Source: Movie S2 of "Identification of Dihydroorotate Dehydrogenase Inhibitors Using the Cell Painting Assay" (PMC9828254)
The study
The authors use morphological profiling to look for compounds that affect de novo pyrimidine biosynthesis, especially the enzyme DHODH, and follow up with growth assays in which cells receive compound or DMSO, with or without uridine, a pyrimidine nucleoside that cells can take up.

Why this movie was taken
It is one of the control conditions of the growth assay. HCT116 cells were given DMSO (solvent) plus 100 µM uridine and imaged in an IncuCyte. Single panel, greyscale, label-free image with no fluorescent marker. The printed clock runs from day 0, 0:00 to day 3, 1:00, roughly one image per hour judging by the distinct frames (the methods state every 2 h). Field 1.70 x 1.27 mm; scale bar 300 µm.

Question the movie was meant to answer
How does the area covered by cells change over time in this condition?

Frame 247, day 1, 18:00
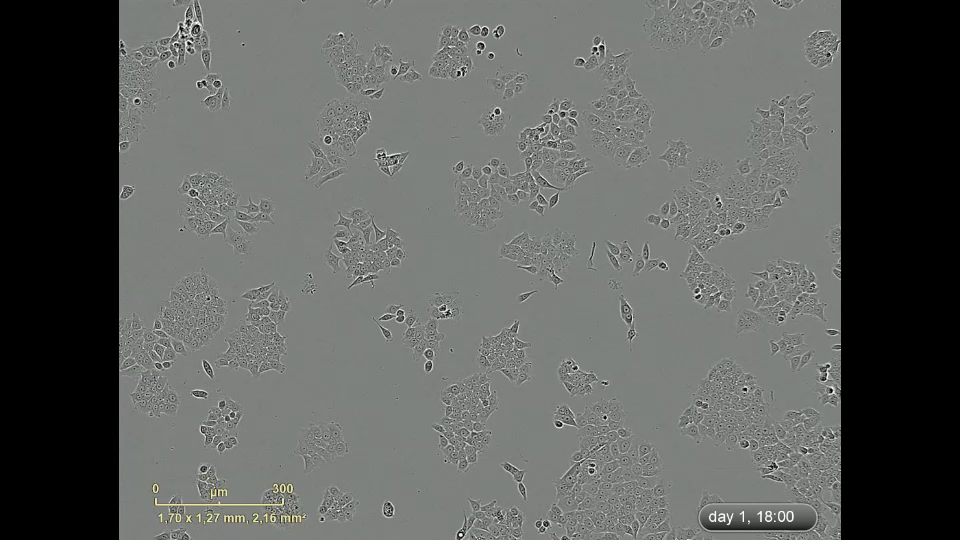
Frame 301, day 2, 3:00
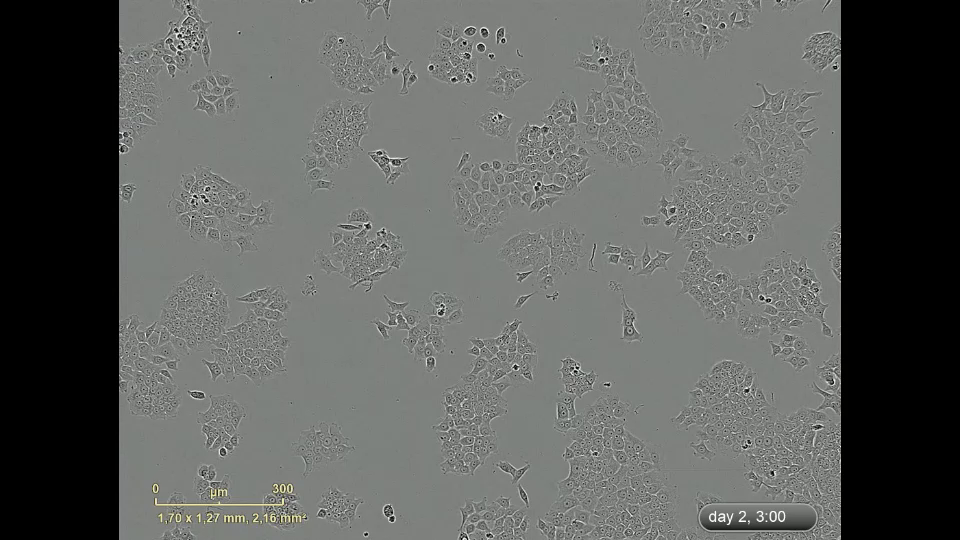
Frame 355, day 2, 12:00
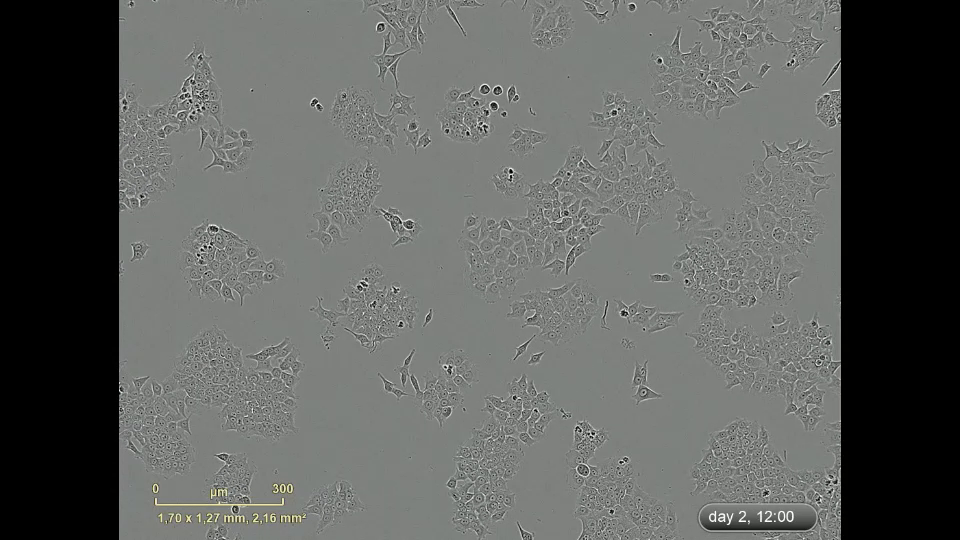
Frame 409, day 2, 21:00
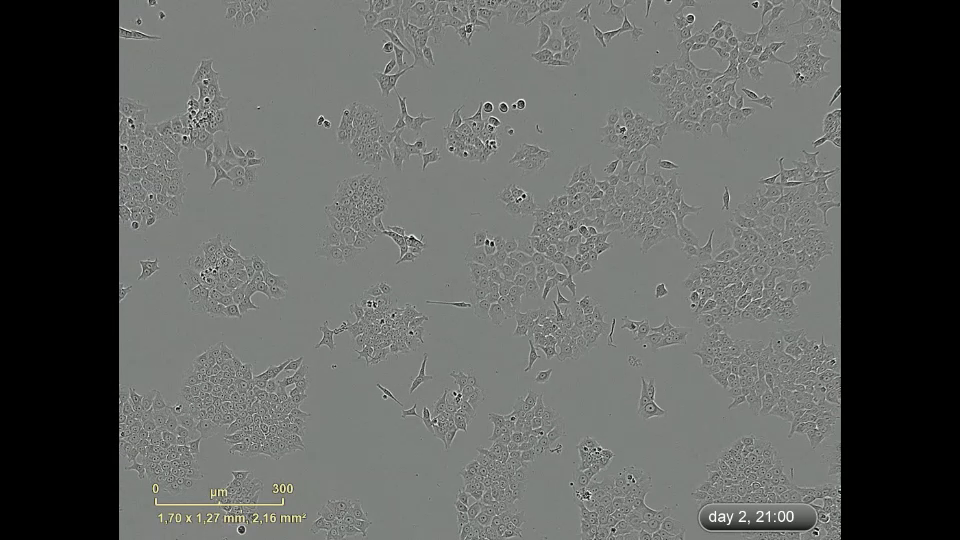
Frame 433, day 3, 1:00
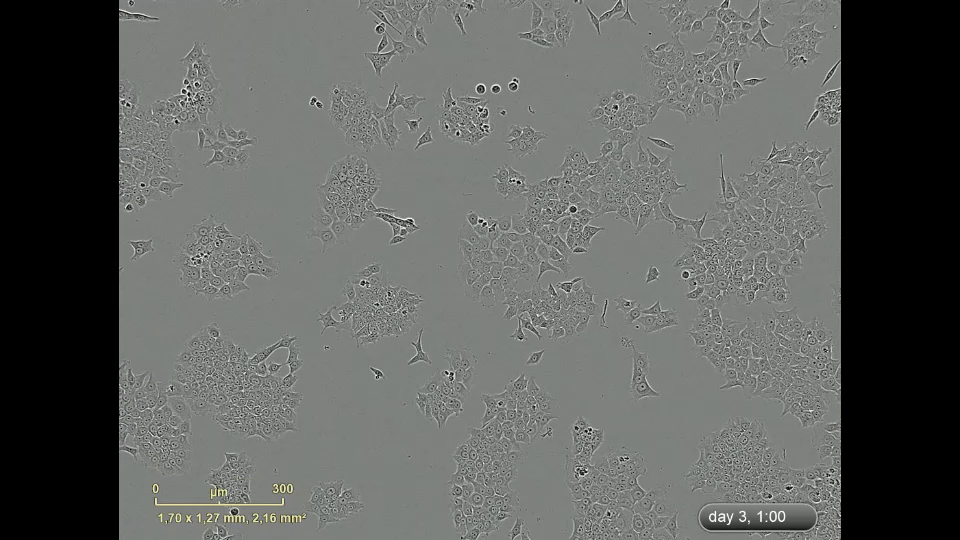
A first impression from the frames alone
Growth stalls at about a third of the surface in a well thought to be DMSO plus uridine. Seen: islands flatten and merge until about day 2, 3:00. Broad gaps then persist, and coverage stays near 34-37% for the last 22 h. Most cells remain attached and flat, a few divide and a few fragment. From the earlier measurements, three other wells of this assay reach 87-94%. Known: uridine salvage should bypass DHODH, so solvent plus uridine should not limit growth. Inference: either the assumed label is wrong and this is a pyrimidine-limited condition, or this well has another, mostly cytostatic problem. Free surface makes contact inhibition a poor explanation.

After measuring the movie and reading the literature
Stalled well is the inhibitor, not the control
The colon-cancer cells that stop spreading in this movie are not the solvent-plus-uridine control: all 54 of 54 cell positions read from the authors' picture labelled "compound 7", a growth inhibitor given without uridine, fall on cells here, so the stall is the paper's own reported result.

The first reader saw HCT116 islands stop expanding with most of the surface free, in a well assumed to be DMSO plus uridine. The stall is real; the assumed label is not. Two things could not be tested: the plate map was unavailable, and this single well has no uridine add-back. Treatment rests on the authors' figure label, and cause on their rescue data.

Seen: coverage rises at 0.75-1.0 %/h before day 2, then at 0.11-0.13 %/h from day 2, 3:00 to day 3, 1:00, at all four thresholds. The plateau is 35-40% with a strict mask and 45-49% with a loose one; outlines on the images favour the higher figure, so "a third" is low. Growth is strongly slowed rather than zero. The same mask finds sustained growth in 3 of 5 other movies (s002, s005, s008) and slowing in 2 of 5 (s001, s006). Starting coverage is 10.8%, the lowest of the six but close to the rest (11.1-14.1%), so thin seeding is a poor explanation. Divisions were not counted.

The supplement settled the identity. Fig. S7 prints a "cpd 7" row at 0, 24, 48 and 72 h, and by eye these are this movie's cells. At 0 h, 54 of 54 positions read from the panel fall on cells in frame 1, against 11-15 in each of five other movies and at most 21 in 5000 random shifts and mirror images. The reading was not blind. The same test pairs compound 2 with s001 (33/34), DMSO with s005 (25/25) and brequinar with s006 (25/25). File numbers therefore do not follow movie numbers; this is Movie S7, 10 µM compound 7 without uridine.

The paper reports the result: compounds 2-7 suppress growth after 36 h, and uridine restores it. Figs 3C and S9C plot compound 7 alone levelling near half confluence. Figs 4F and S13 show orotate rescue, and Fig. S12 shows none by dihydroorotate. Fig. S5A shows DMSO plus uridine growing normally. Compound 7 was inactive on purified DHODH, so pyrimidine limitation as the cause is inferred from rescue, not seen here.

The reader's first alternative, a wrong label and a pyrimidine-limited condition, is supported; a faulty control is not. Side note: the DMSO and DMSO + uridine rows of Fig. S6 look like the same field at all four times. This may be a panel slip; it does not bear on this field. Nothing new about biology remains.

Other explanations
1. True DMSO + uridine well that failed: 0.01. Against: 54/54 position match to the compound 7 panel; Fig. S5A shows DMSO + uridine growing like DMSO.
2. Brequinar well (numbering from the first file): below 0.01. Against: the printed brequinar panel matches s006 at 25/25 and this movie at only 9/25.
3. Authors mislabelled the panel: about 0.01. For: the "DMSO" and "DMSO + uridine" rows of Fig. S6 look like the same field at all four times, so a slip in panel assembly elsewhere is conceivable. Against: this movie's growth fits the plotted compound 7 curves.
4. Seeding or edge fault: under 0.02. Starting coverage is 10.8%, against 11.1-14.1% in the other five, and 23.1% at day 1, against 21.7-24.3% in two of the fast wells, s008 and s005. It is the lowest start of the six, but only slightly.
5. Segmentation or contrast loss: excluded by contours and by growing controls under the same mask.

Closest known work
PMC9828254 (opened): same field, same stall, same interpretation. Nothing is left as new; only the label assumed for this file differs.
PMC1977736 (opened at passages): uridine reverses brequinar growth inhibition in Colon 26-10 cells; same principle, different drug and cells.
PMC7707548 and PMC3398955 (search abstracts only, not opened): other studies of pyrimidine-synthesis or DHODH-inhibitor effects on tumour cell growth.

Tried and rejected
Numbering by file order was tried first; it predicts s003 = brequinar and s001, s002 = fast controls. Rejected: s001 slows and matches compound 2 at 33/34. Random-shift and mirror nulls for the position match: maximum 21/54. Seeding and contrast artefacts: not supported. A first coverage script stopped on an index error and was rerun. The wells in s002 and s008 were not matched to a printed panel. s007 and s009 were not opened.

